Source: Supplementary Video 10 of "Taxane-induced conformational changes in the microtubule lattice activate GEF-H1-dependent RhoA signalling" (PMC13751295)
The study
The authors ask how drugs that act on microtubules, including taxanes, affect GEF-H1, a microtubule-associated activator of the small GTPase RhoA, in cultured human cells and with purified proteins.

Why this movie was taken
It belongs to a set of live recordings of GEF-H1 and microtubules before and after a compound is added to the medium. The cells are HT1080 human fibrosarcoma cells, transiently transfected. Left panel: GFP-GEF-H1 (full-length GEF-H1 tagged with GFP). Right panel: mCherry-α-tubulin, marking microtubules, in the same field. Contrast is inverted, so darker means more signal. Spinning disc microscopy, one image every 30 s, 41 frames; the printed clock (mm:ss) runs from 00:00 to 20:00. The first 10 min are baseline; a blue border and '+DMSO' mark the period after addition. DMSO is the solvent control. The caption text says 10 µM discodermolide was added, but its title and the on-screen label say DMSO, so DMSO is most likely. Scale bar 20 µm.

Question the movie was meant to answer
How is GFP-GEF-H1 distributed relative to microtubules before and after the addition, and does anything change?

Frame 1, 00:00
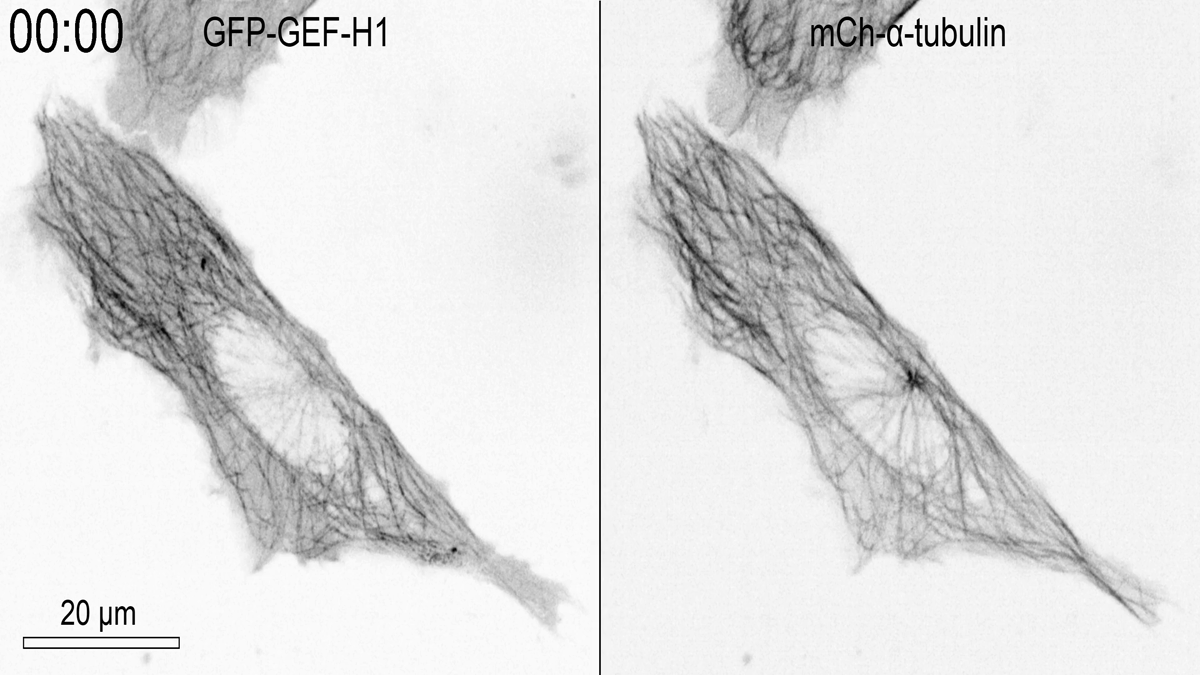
This HT1080 fibrosarcoma cell holds GEF-H1 in two pools, one bound along its microtubules and one free in the cytoplasm. From other work, GEF-H1 on microtubules is kept inactive; when microtubules depolymerise or otherwise release it, the protein can load RhoA with GTP and drive actomyosin contraction (PMC7399486). The recording asks whether adding a compound shifts that balance, and this run, most likely the DMSO control, tests whether solvent addition alone does so.

At baseline the bound pool is prominent. GFP-GEF-H1 traces long filaments that match the mCherry-α-tubulin network through the broad end of the cell and around the nucleus. It lines the lattice along its length rather than only the growing tips. A diffuse haze between filaments fits a soluble pool, and the nucleus largely excludes both proteins.

The match is not perfect. In the thin tail a distinct microtubule bundle reaches the tip, yet GEF-H1 there is mostly haze with only faint filaments. Microtubules also radiate from a bright centrosome beside the nucleus, where GEF-H1 relative to tubulin is about half that of the surroundings, so it does not simply follow tubulin density. A few compact GEF-H1 spots lack an equally strong tubulin signal and may be aggregates of the expressed protein. Expression level could also raise the free fraction. The spread, elongated cell shows no obvious contraction, though one frame cannot report RhoA activity.

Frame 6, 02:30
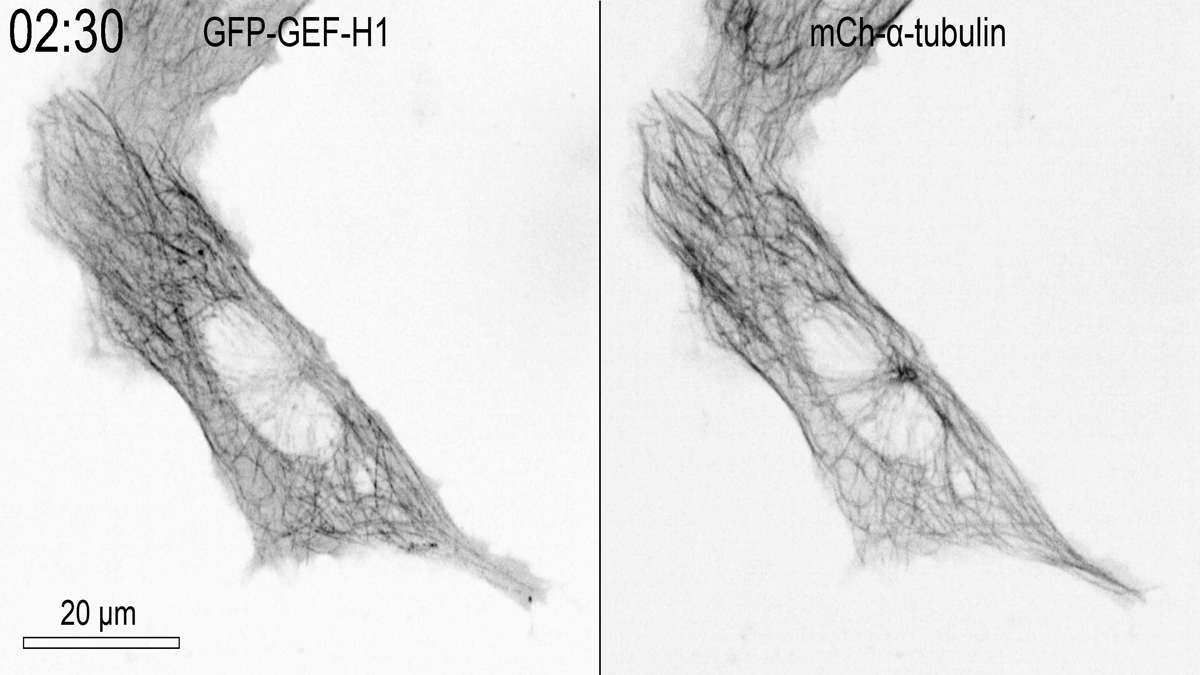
GEF-H1 keeps its microtubule association while the network beneath it turns over and bends. In the broad end, filaments curve, loop and regroup within tens of seconds, and GFP-GEF-H1 continues to decorate the rearranged tubulin arrays, including those along the side facing the neighbour. Growth, shrinkage and motor- or actin-driven bending probably all contribute; decoration that persists through this fits either rapid exchange with the soluble pool or bound protein moving with its filament. There is no net shift toward the cytoplasm, and the centrosome stays poor in GEF-H1 relative to tubulin.

The cells are also moving: the neighbour pushes a protrusion against the broad end, microtubules extend into it, and GEF-H1 marks some of them. The thin tail draws in about 3 µm, probably ordinary rear retraction during migration.

The compact spots are not static. One near the nucleus resolves into two by 01:00 but is single again by 02:00. At the tail base, one of three spots disappears between 01:00 and 01:30 as a new one appears about 14 µm farther down the tail. If it is the same particle, it averaged nearly 0.5 µm/s, too fast for tissue-like drift and suited to motor transport along the tail bundle, so cargo is a serious alternative to inert aggregates.

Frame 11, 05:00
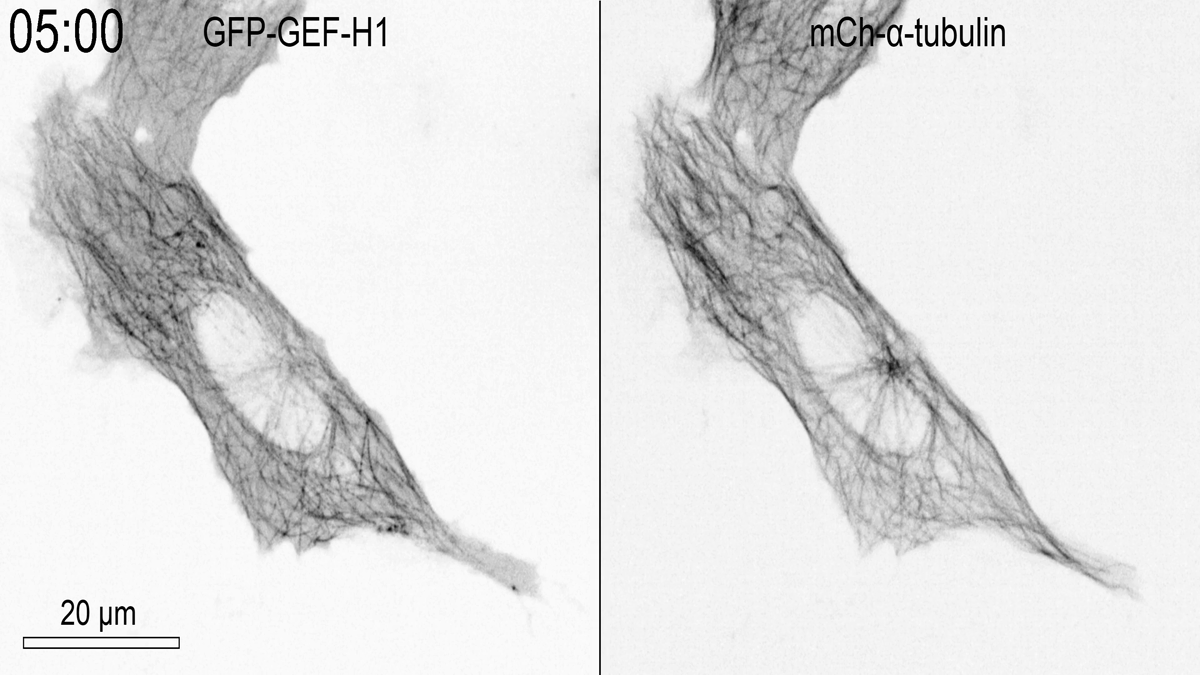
GEF-H1 stays on the lattice as the microtubule network keeps remodelling, with no net release into the cytoplasm, so the undisturbed binding balance looks steady. In the broad end, microtubules next to the neighbour bend into a nearly closed ring between about 04:00 and 05:00, and GEF-H1 follows its curve. Motor forces or actin flow probably buckle these filaments; the bending does not visibly strip GEF-H1 off.

In the tail, GEF-H1 still marks the microtubule bundle only faintly, well below its decoration in the cell body. Binding therefore varies between microtubule populations, perhaps through lattice state, modifications or competing proteins.

At the contact, small gaps open between the cells by 04:30 to 05:00, and the neighbour's ragged edge smooths into a concave arc, suggesting partial separation under tension. A thin lamella on the opposite side spreads, then fades. Compact GEF-H1 spots at the tail base gather and shift a few micrometres toward the cell body, much of it together with the surrounding cytoplasm, perhaps carried by rear retraction.

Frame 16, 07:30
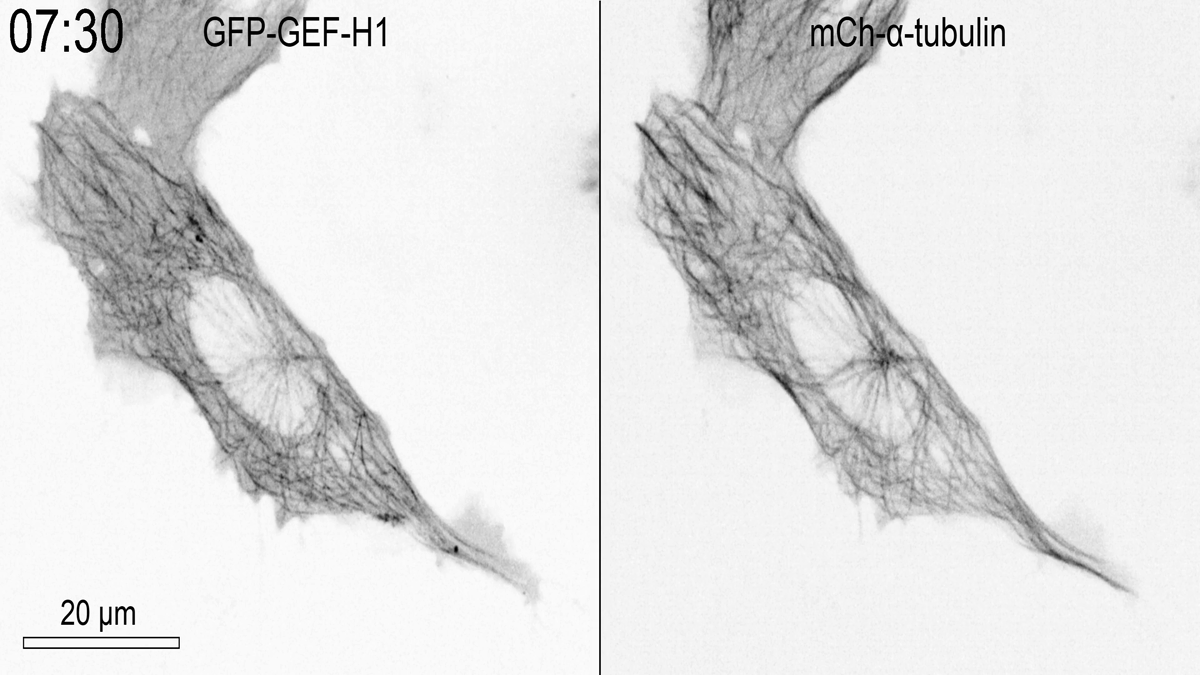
GEF-H1 keeps its balance between lattice and cytoplasm while the cell changes shape around it. By 07:30 the ring of microtubules has opened out, and tubulin has gathered into a thicker array at the far corner of the broad end, where GEF-H1 marks it too. The separation at the contact did not progress: the broad end spreads a smooth margin across most of the gap, leaving one small hole.

Near the outer margin of the broad end, a compartment about 1.4 µm wide that excludes both GEF-H1 and tubulin appears at 07:00 and persists at 07:30. It is probably a fluid-filled vacuole such as a macropinosome.

In the tail, a compact GEF-H1 spot moves about 9 µm from the tip toward the cell body between 05:00 and 06:00, then stalls, while the tip barely moves. If this is one spot, rear retraction cannot explain it, and motor transport along the bundle is more likely. GEF-H1 now stands out more clearly on the tail filaments, so binding there is weak rather than absent and is rising.

A lamella fans out beside the tail with only diffuse signal, consistent with soluble protein entering a microtubule-poor region. Near the tail base, the cell margin draws in a few micrometres and leaves thin fibres, local remodelling without whole-cell contraction.

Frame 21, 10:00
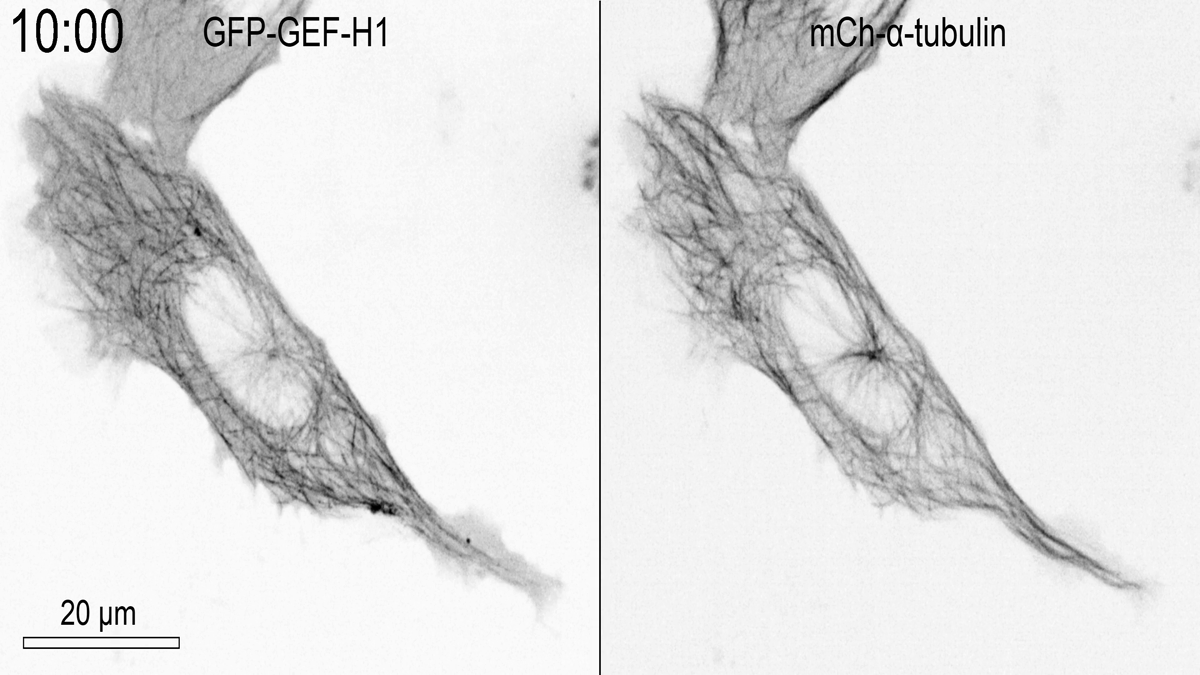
GEF-H1 ends the baseline with its lattice and soluble pools both intact: it still marks the microtubules as they bend and regroup, including new arcs around the front of the nucleus. Filaments crossing the nucleus carry GEF-H1 at least as clearly as at the start, and the tail bundle carries it more clearly. Ten minutes of remodelling without net release sets the reference for the solvent addition.

The cell body is travelling inside the cell: since 00:00 the nucleus has advanced about 7 µm and the centrosome about 6 µm toward the broad end, with the tail left behind, as in a migrating cell. The broad end keeps protruding. On its outer side a ragged, thin lamella spreads past most microtubules from about 09:00, carrying mainly soluble GEF-H1, probably pushed out by actin. At the contact, the hole lengthens along the cell border, so separation resumes slowly. The tail tip advances about 2 µm, so the tail is not simply retracting.

The tail spot resumes moving, about 3 µm toward the tip by 09:30, then part-way back. Reversals favour opposing motors over steady flow. Spots near the nucleus merge or overlap, and those at the tail base form a denser cluster, consistent with coalescing aggregates or clustering cargo.

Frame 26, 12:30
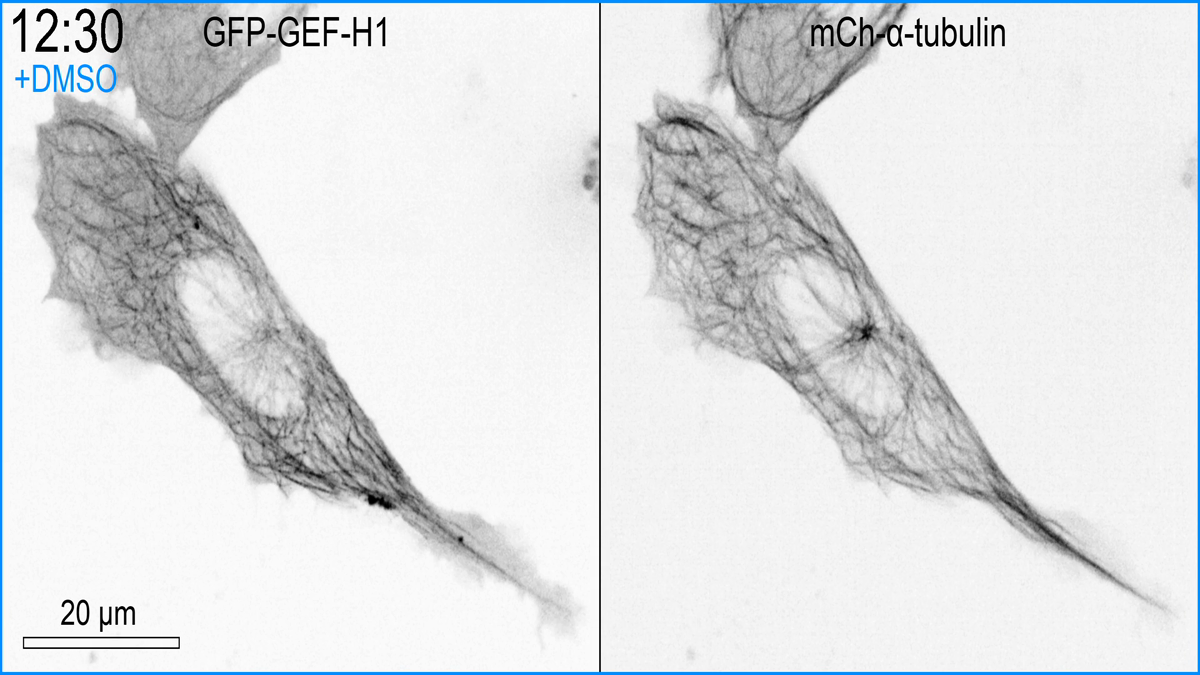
GEF-H1 keeps its microtubule-bound pool through the first two minutes after solvent addition, with no abrupt release as the control enters the medium. It still lines the filaments toward the tail and along the nucleus, and the array converging on the centrosome remains marked. In the broad end the tubulin filaments have dispersed and regrouped, but GEF-H1 on them stands out from the haze as much as just before addition. By contrast, in the paclitaxel recording of an HT1080 cell from the same series, GEF-H1 loses much of its match to the microtubules in the first image after addition, so a release of that kind would have been seen.

The centrosome moves about 2.5 µm toward the broad end and the nucleus follows the same way, continuing their baseline advance.

Separation from the neighbour speeds up: the gap opens along the border, leaving a narrow bridge, and the neighbour's microtubules bend along its withdrawn edge. The thin outer lamella draws back to a scalloped margin that microtubules nearly reach, while the tail lengthens about 4 µm. Because this continues baseline behaviour, it gives little reason to infer RhoA-driven whole-cell contraction.

The tail spot slides toward the cell body until 11:30, then turns back toward the tip.

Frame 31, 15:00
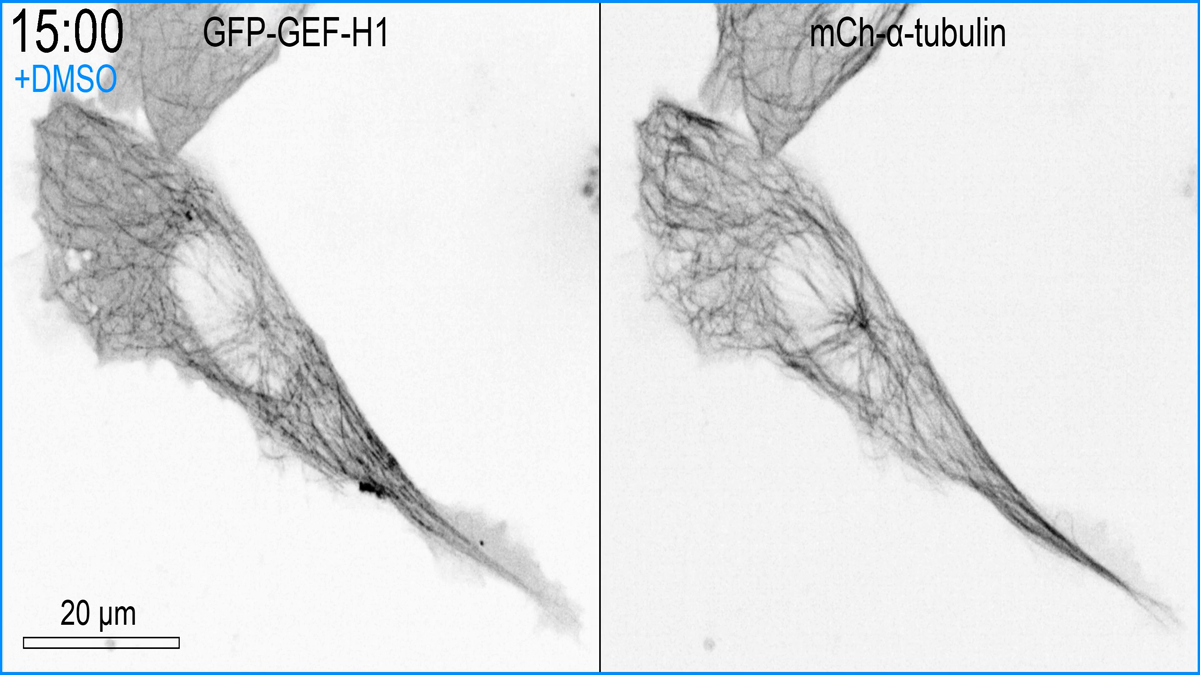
GEF-H1 keeps decorating microtubules five minutes into the control period, so the solvent still shows no sign of shifting the bound-to-soluble balance. The filaments between nucleus and tail align into straighter, more parallel tracks, and both GEF-H1 and tubulin are denser there as the cell narrows. The broad end is paler in both proteins as it spreads, but its filaments remain marked.

Near the outer margin of the broad end, rounded compartments excluding both GEF-H1 and tubulin become clear by 14:30 and persist to 15:00, larger than the one seen in baseline. They are probably fluid-filled vacuoles, perhaps macropinosomes formed by the ruffling edge, though small openings in a thin lamella are possible. They displace soluble protein rather than report GEF-H1 release, and the baseline example argues against a solvent effect.

The flank near the tail draws in, leaving curved fibres, while the nucleus moves about 3 µm and the centrosome rather less toward the broad end, consistent with continued polarised movement. The neighbour stays joined by its narrow bridge and extends a thin process, then a lamella, beside the gap. The tail spot creeps unevenly about 2–3 µm toward the tip.

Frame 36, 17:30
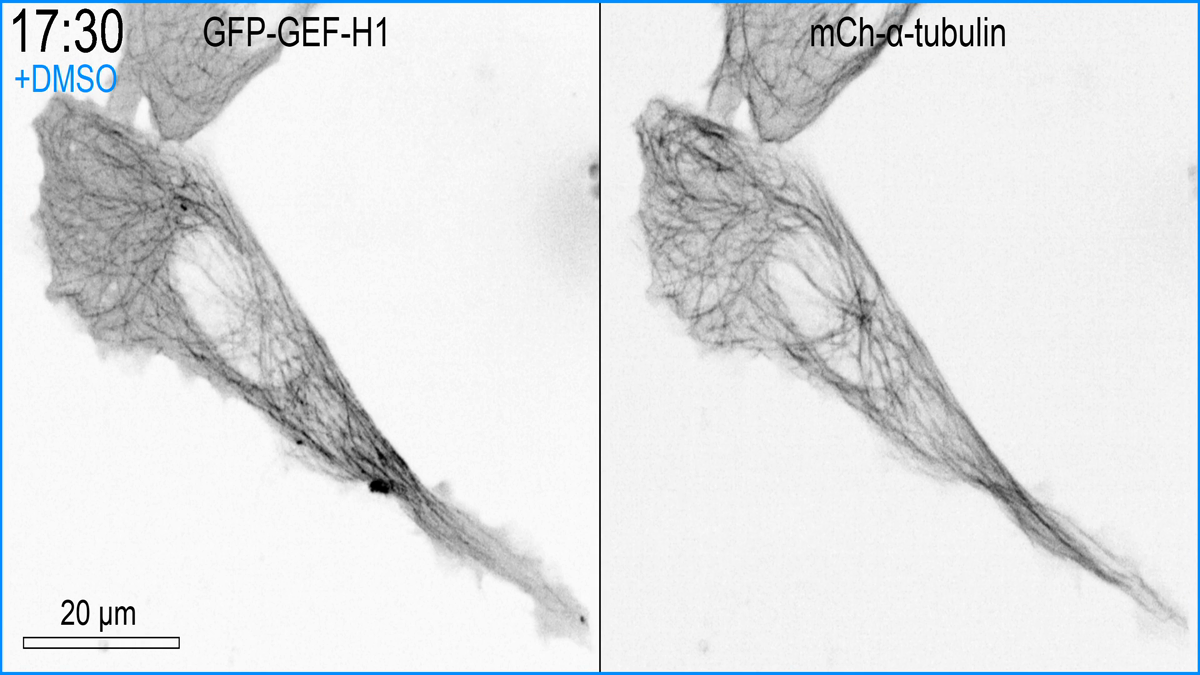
GEF-H1 stays on the lattice more than seven minutes after solvent addition. In the broad end its filaments fan from beside the nucleus toward the margin, so the decoration has followed another rearrangement of the network without loss. The nucleus has almost stopped advancing since 15:00.

The compartments excluding GEF-H1 and tubulin there are transient: the largest pair appears to join by 15:30, then all move or shrink and are nearly gone by 17:30. Fusion and shrinkage suit macropinosomes, though closing gaps in a thin lamella could look similar.

In the tail, the tight microtubule bundle has splayed by 17:30 into separate strands that reach toward the tip, while soluble GEF-H1 fills the widened cytoplasm around them. The tail spot creeps about 2 µm until 17:00, then a spot appears at the tip about 14 µm away as the old one vanishes. This repeats the jump seen near 01:00; if each is one spot, about 0.5 µm/s fits kinesin transport, assuming plus ends point tipward.

The contact is weakening. The neighbour's lamella reaches the broad end beside the gap by 16:00 and encloses it, but by 17:30 its pointed edge has become blunt and withdrawn, leaving a paler bridge.

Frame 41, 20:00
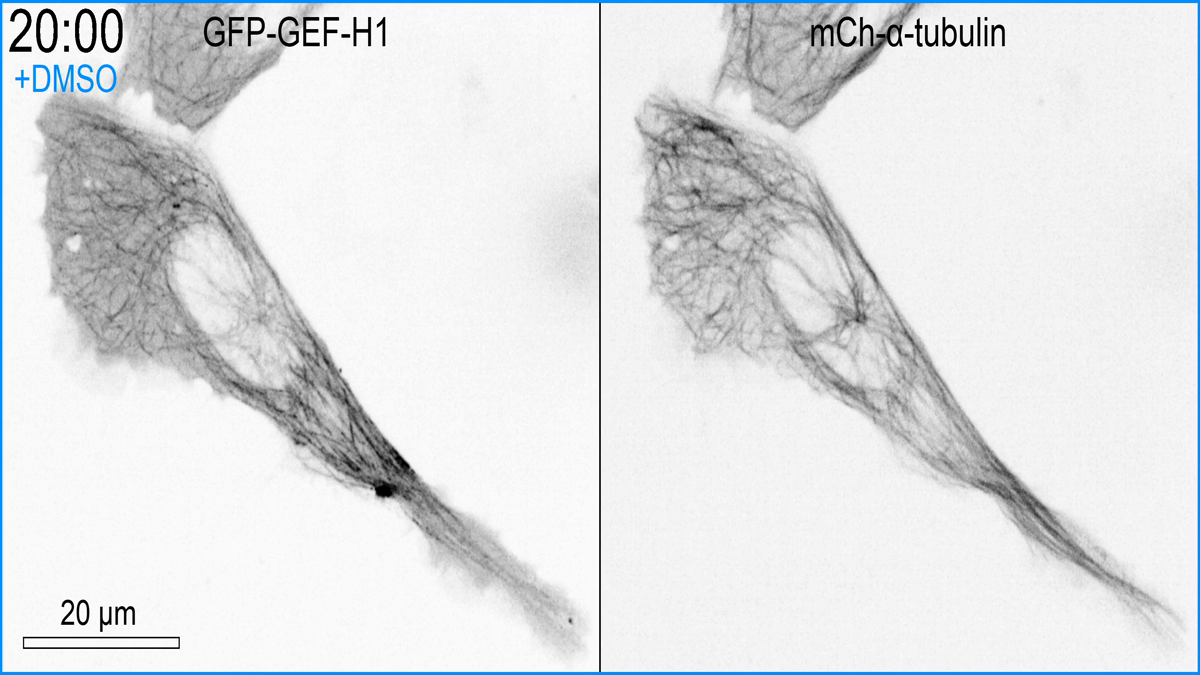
GEF-H1 ends the recording still bound along its microtubules, ten minutes after solvent addition, with no sustained release or new enrichment. It follows the curved filaments of the broad end and the strong tracks between nucleus and tail, and faintly marks those radiating from the centrosome. If this is DMSO, as the label says, neither solvent nor imaging visibly disturbs binding; RhoA activity itself is not measured.

The cells now appear to part: the already weakened bridge pales further until 19:00, and the neighbour's lamella beside it lets go last, leaving a continuous gap by 20:00. Tension and edge retraction probably complete the slow detachment that began in baseline.

A new compartment excluding both proteins opens at 18:00 and shrinks, then a larger one appears near the outer margin at 20:00. This repeated turnover favours macropinosomes, though transient gaps remain possible. A thin lamella spreads nearby from 19:30.

In the tail, the splayed microtubules gather by 18:00, when one bowed filament carrying GEF-H1 runs to the tip, and they fan out again by 20:00. The spot stays near the tip, drifting 1–2 µm bodyward, so its fast movement was a brief episode.

